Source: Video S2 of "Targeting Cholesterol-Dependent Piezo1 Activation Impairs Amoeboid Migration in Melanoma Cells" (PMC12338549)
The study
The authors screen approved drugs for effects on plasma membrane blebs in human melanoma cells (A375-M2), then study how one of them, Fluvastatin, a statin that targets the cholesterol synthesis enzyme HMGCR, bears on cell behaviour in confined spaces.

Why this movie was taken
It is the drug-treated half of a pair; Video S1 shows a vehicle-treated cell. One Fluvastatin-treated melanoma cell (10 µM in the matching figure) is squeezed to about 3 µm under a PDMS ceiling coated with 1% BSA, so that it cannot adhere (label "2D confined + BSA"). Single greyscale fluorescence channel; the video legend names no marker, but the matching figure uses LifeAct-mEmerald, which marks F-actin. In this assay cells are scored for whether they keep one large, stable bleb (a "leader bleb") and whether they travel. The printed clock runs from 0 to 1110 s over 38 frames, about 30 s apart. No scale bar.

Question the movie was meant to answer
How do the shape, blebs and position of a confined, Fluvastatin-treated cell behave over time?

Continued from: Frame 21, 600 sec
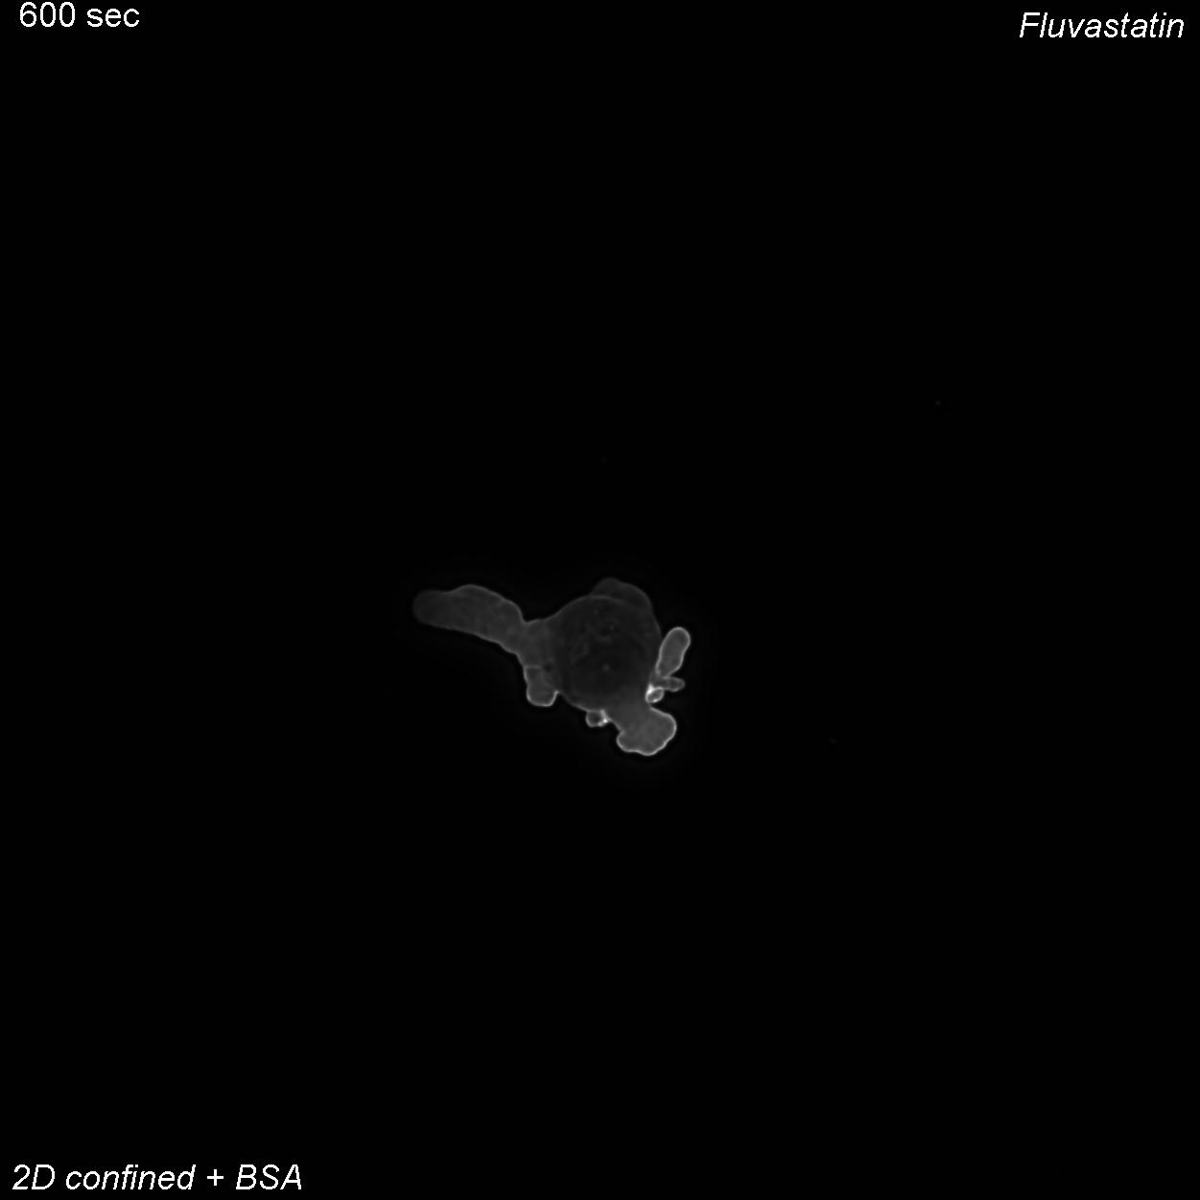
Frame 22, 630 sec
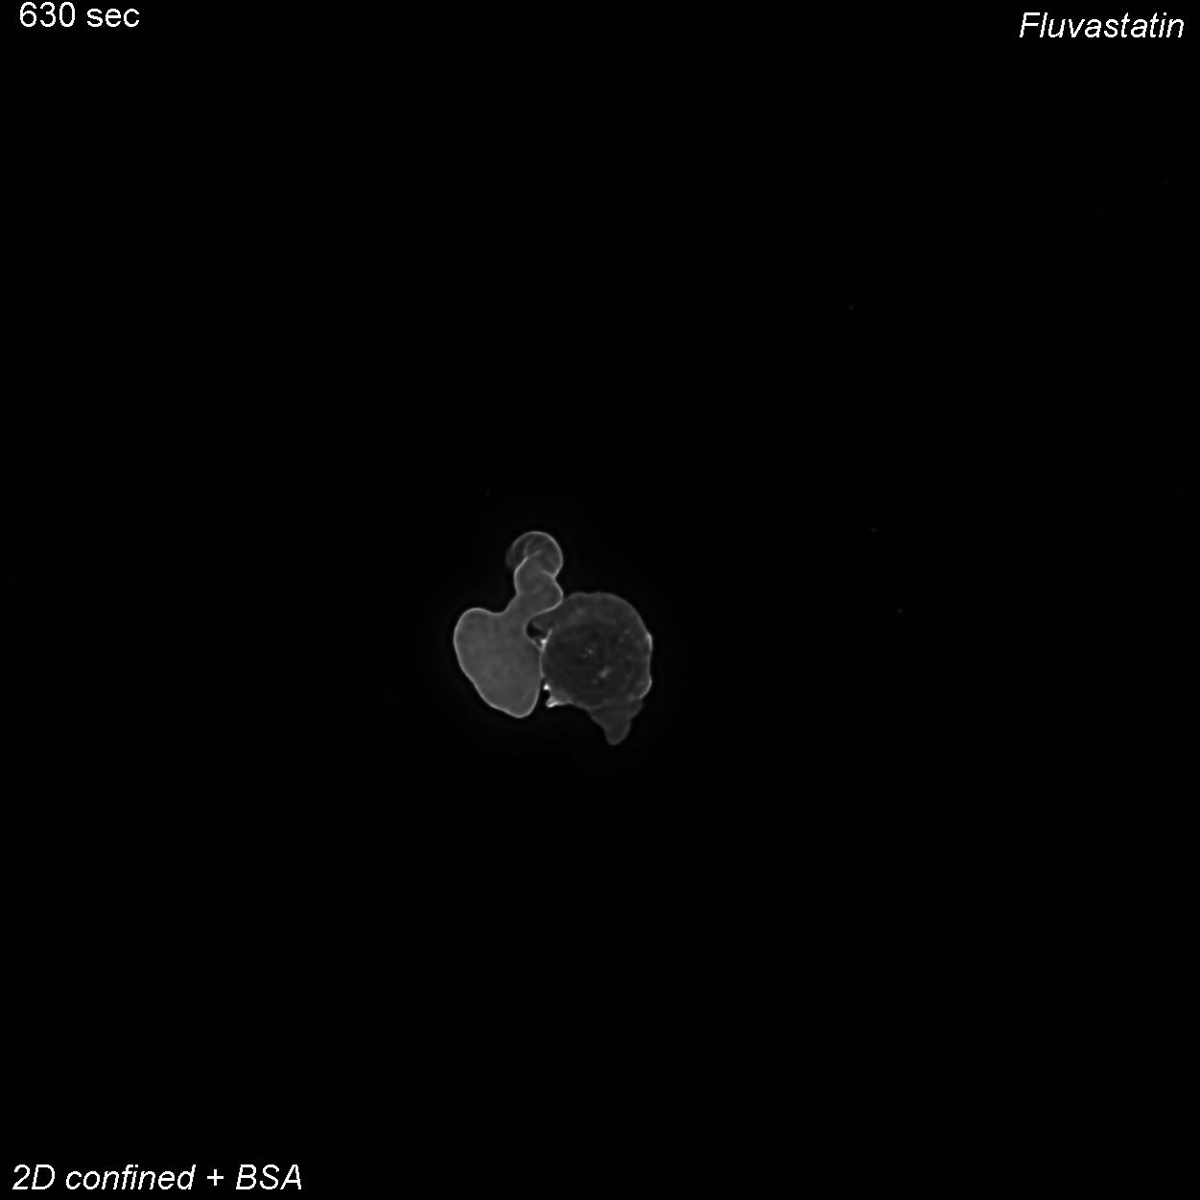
The cell gathers most of its extruded cytoplasm into one branched protrusion, but again rearranges it within 30 s. A broad lobe beside the body has a continuous actin rim and bright interior, fitting a rebuilt cortex. A narrower arm branches from it. Nested arcs and a faint edge in the arm's rounded end suggest repeated membrane detachment there, so pressure is probably escaping sideways from the lobe.

Two origins are possible. The long bleb may have contracted and filled into this lobe while the scalloped lobe on the other side drained. Alternatively, the body turned: two actin knots about 60° apart flanked the scalloped lobe at 600 s, and a similar pair now flanks the attachment of the large lobe, both about 90° farther around. In that case the scalloped lobe was carried round and refilled, and the long bleb was resorbed. Sampling at 30 s cannot separate these.

The finger is gone too, and a small dim bleb on the far side could be a remnant or a new outgrowth. The body is rounder but nearly in place, so consolidating volume has not yet produced travel.

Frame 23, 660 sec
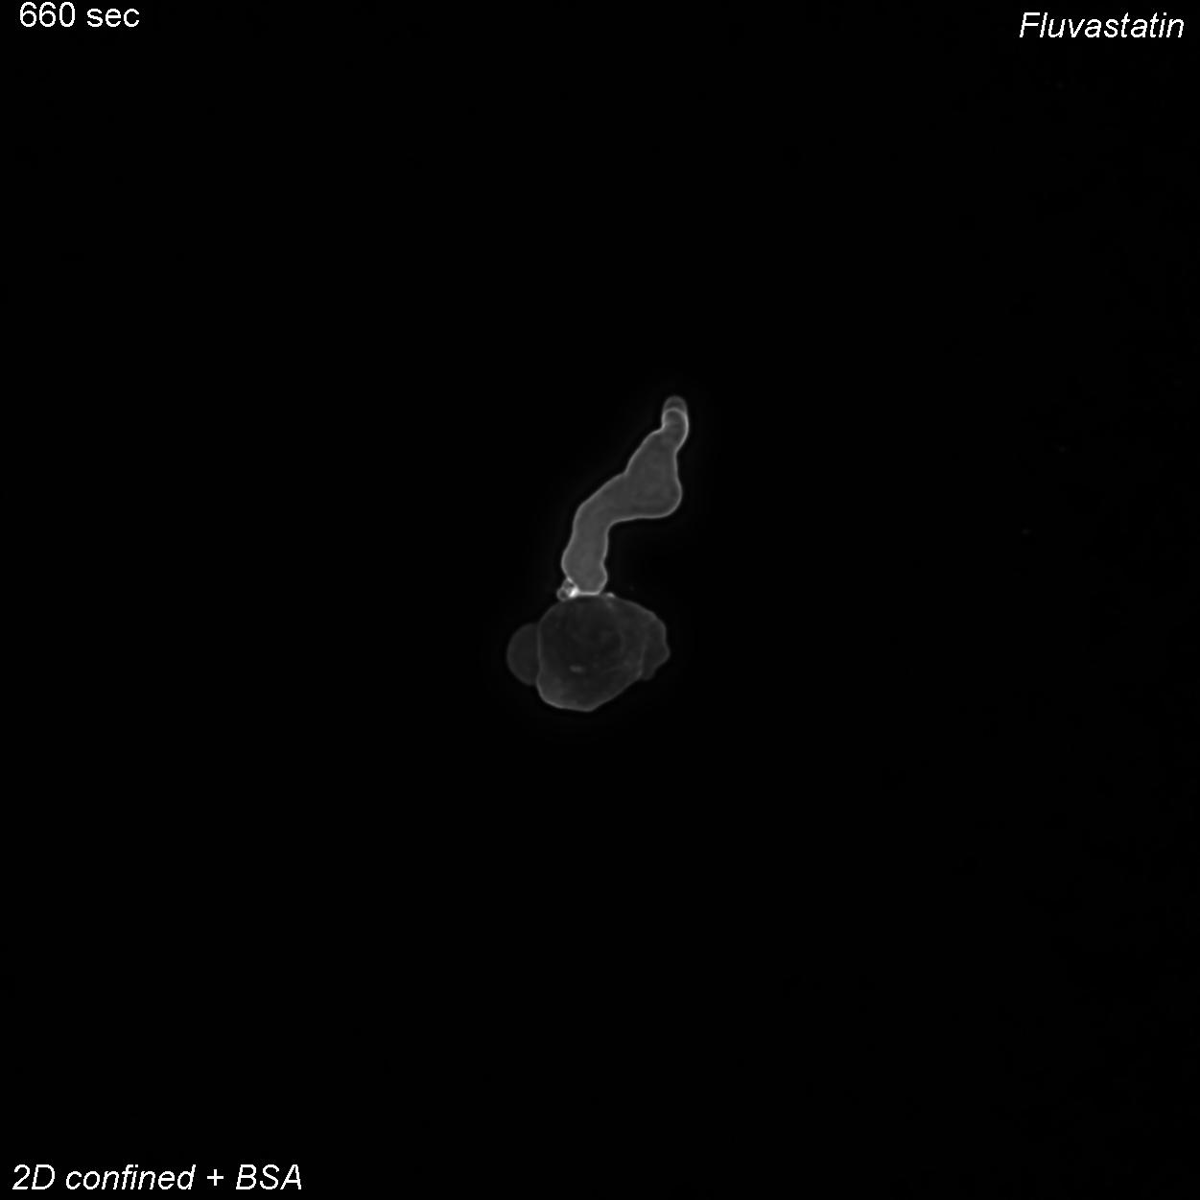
The cell squeezes its broad lobe into a single long, bent bleb, probably by driving cytoplasm into the arm where membrane was repeatedly detaching at 630 s. The new bleb has roughly the area of the lobe and arm together, so little volume need have come from the body. Its rim is mostly continuous and its interior stays bright, as expected of reused cortex. A dim cap beyond an actin arc at the narrow tip suggests detachment is continuing there.

The actin knots still flank the narrow base, now about 110° farther around the body. A flank bleb has shifted by about 100° in the same direction, and a bright streak inside the body by about 65°. This strengthens the idea that body and outlet turned together, with the interior lagging behind the cortex, although the rounder flank bleb could be new. Some earlier changes of direction may therefore reflect rotation of one persistent neck, not new outlets. The body still has not travelled, so this stretched bleb is not yet pulling it along.

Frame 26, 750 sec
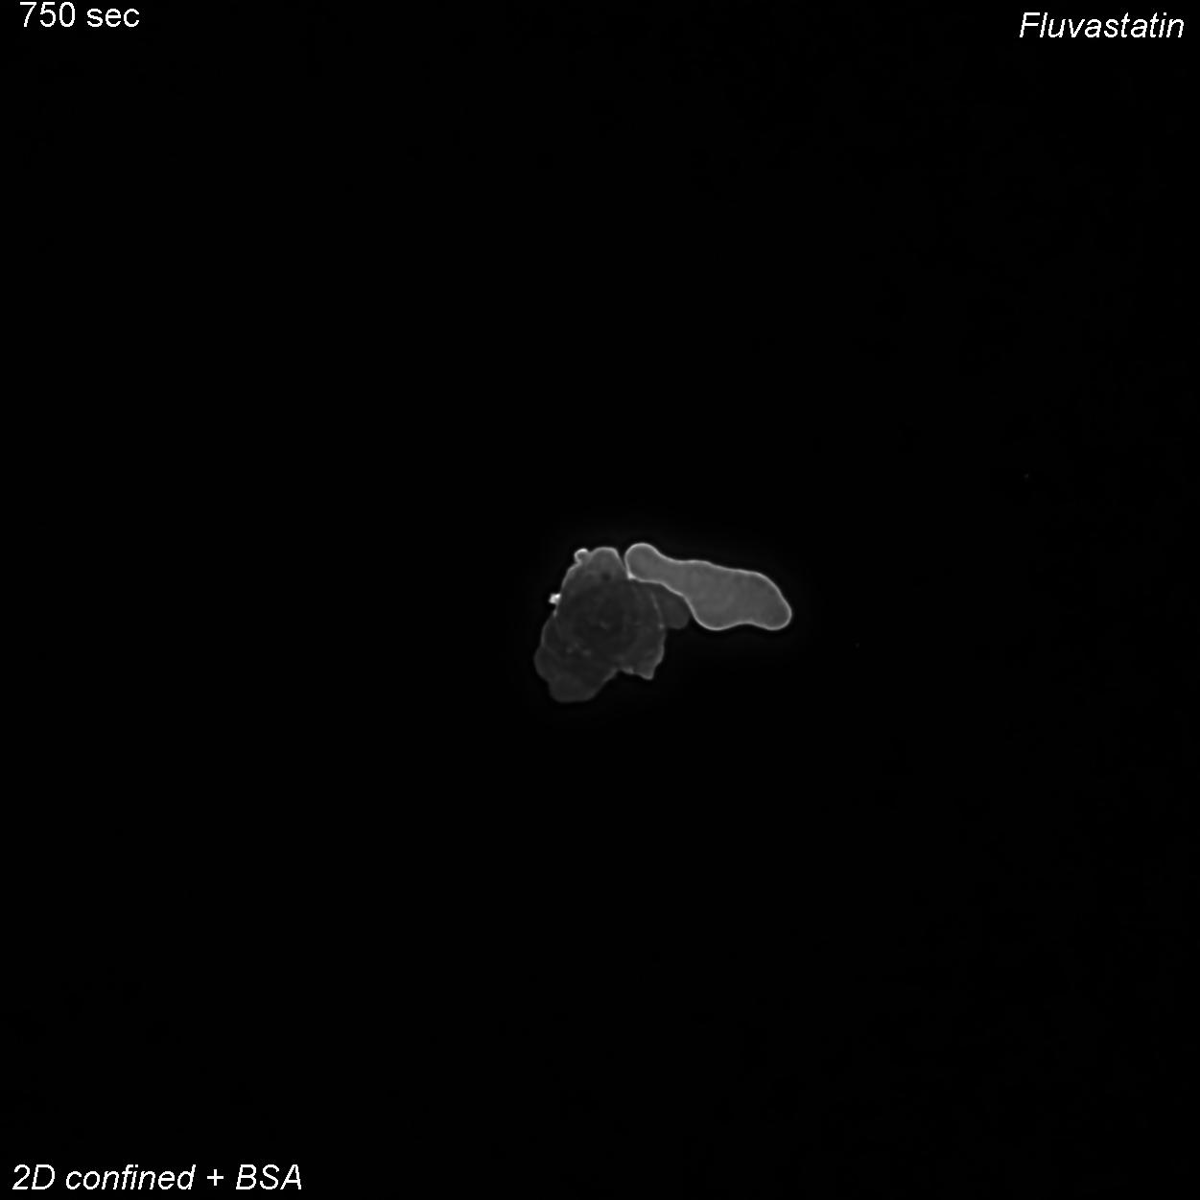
The cell keeps reshaping one bleb instead of draining and replacing it. By 690 s the dim cap is gone and the bleb is thicker behind a continuous actin rim, so cortex has probably caught up. It shortens to an oval by 720 s, with a lobed bud at its far end, then stretches sideways by 750 s. The bud lay on the side of the new extension, so contraction probably drove cytoplasm through that weak site, although the bleb could also have swung about its neck.

The bleb's area changes little while its body contact becomes very narrow, suggesting a constriction that limits exchange; complete severing remains possible. The body meanwhile trades volume among its own dim blebs. Intense actin knots now sit away from the junction, so they are not reliable neck markers, and their separation from the base argues against simple co-rotation here. The bleb is longer-lived, but neither its direction nor travel is sustained.

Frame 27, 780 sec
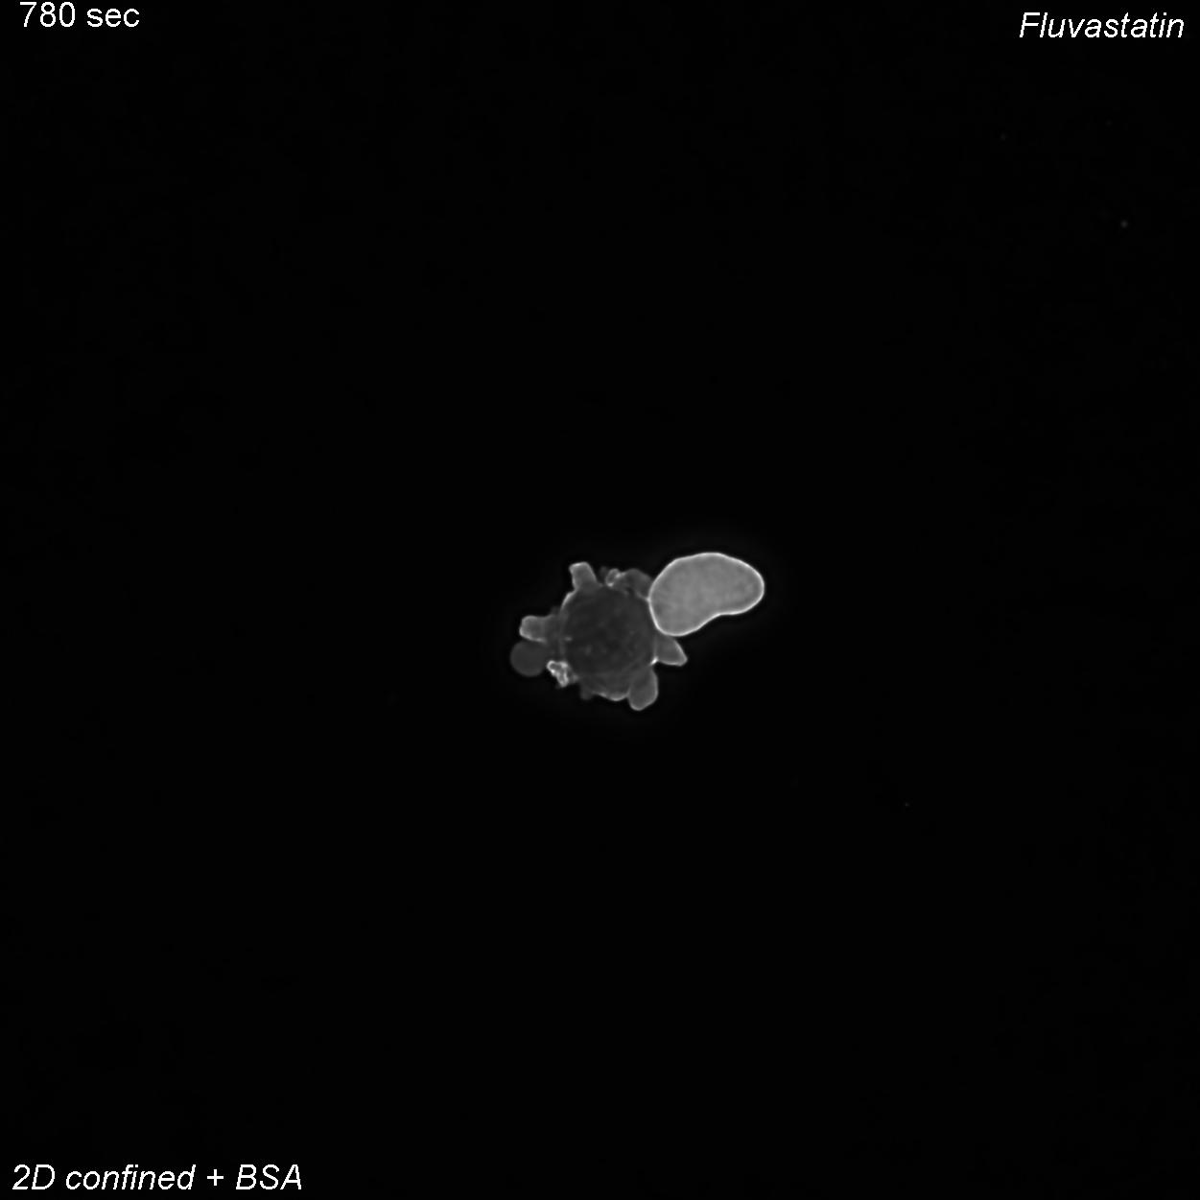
The cell contracts on both sides of its junction: the long bleb pulls into a compact bean against the body, while the body's broad dim lobes give way to a ring of small blebs around a rounder core. The bean is about 15% smaller in outline and brighter relative to the body behind an unbroken rim, fitting a mature cortex that shortens and concentrates its actin. It now lies along the body's edge with no open neck visible, so a very tight constriction, or even severing, remains possible.

The body's scattered blebs suggest that pressure persists but has no dominant outlet. Most have actin rims, whereas one round, nearly rimless bleb on the side away from the bean is probably newly detached. The intense knot beside it fits collapsed blebs, perhaps carried there by body rotation.

The body and its small blebs gain about as much area as the bean loses, and the whole cell's footprint hardly changes. Under a fixed ceiling, that fits some cytoplasm passing back into the body, which makes complete severing the less likely reading. The body shifts only slightly, without sustained travel.

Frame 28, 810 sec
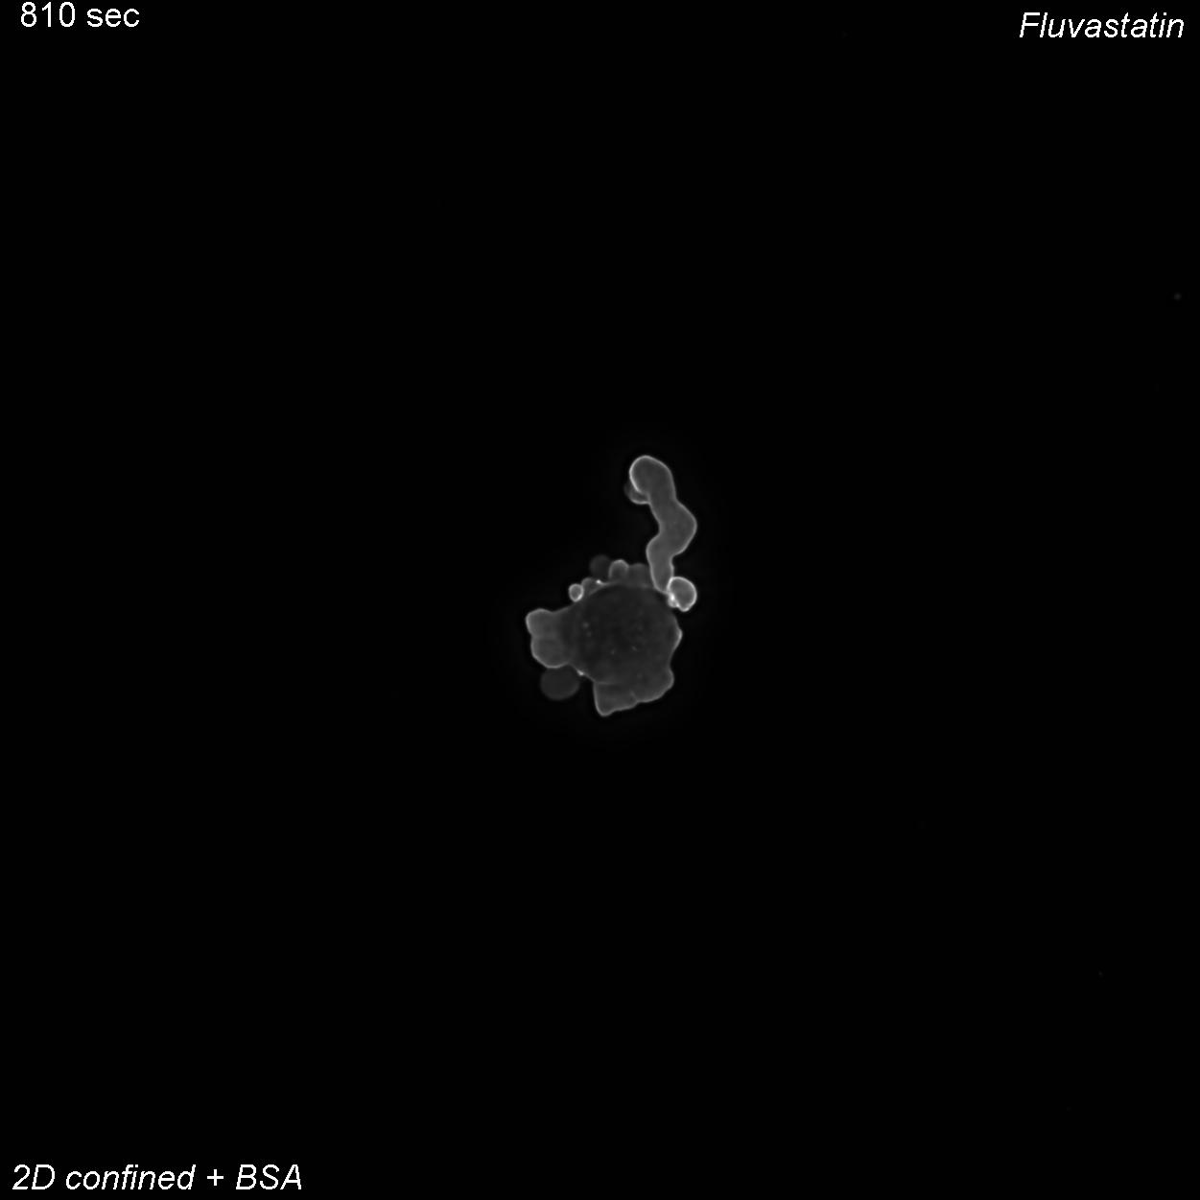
The cell empties its compact bean within 30 s and redirects outflow into a narrow, wavy bleb that leaves the same part of the body's edge. A small, intensely rimmed sphere at the new bleb's base is probably what remains of the bean, its cortex compacted as cytoplasm was squeezed out. The bean's loss, together with the body's swelling into broad lobes on two sides, suggests that some cytoplasm also returned to the body, so severing at 780 s now looks very unlikely.

The wavy bleb is dimmer than the bean but already has a continuous actin rim, strongest at the tip. Cortex there has probably caught up, while a faint bud beside the tip suggests fresh detachment to the side. Across the body, a round, nearly rimless bleb lies close to the earlier one; it could be that bleb, slow to rebuild cortex, or a replacement. Like the bleb before it, this long-lived one has thus collapsed without producing travel.

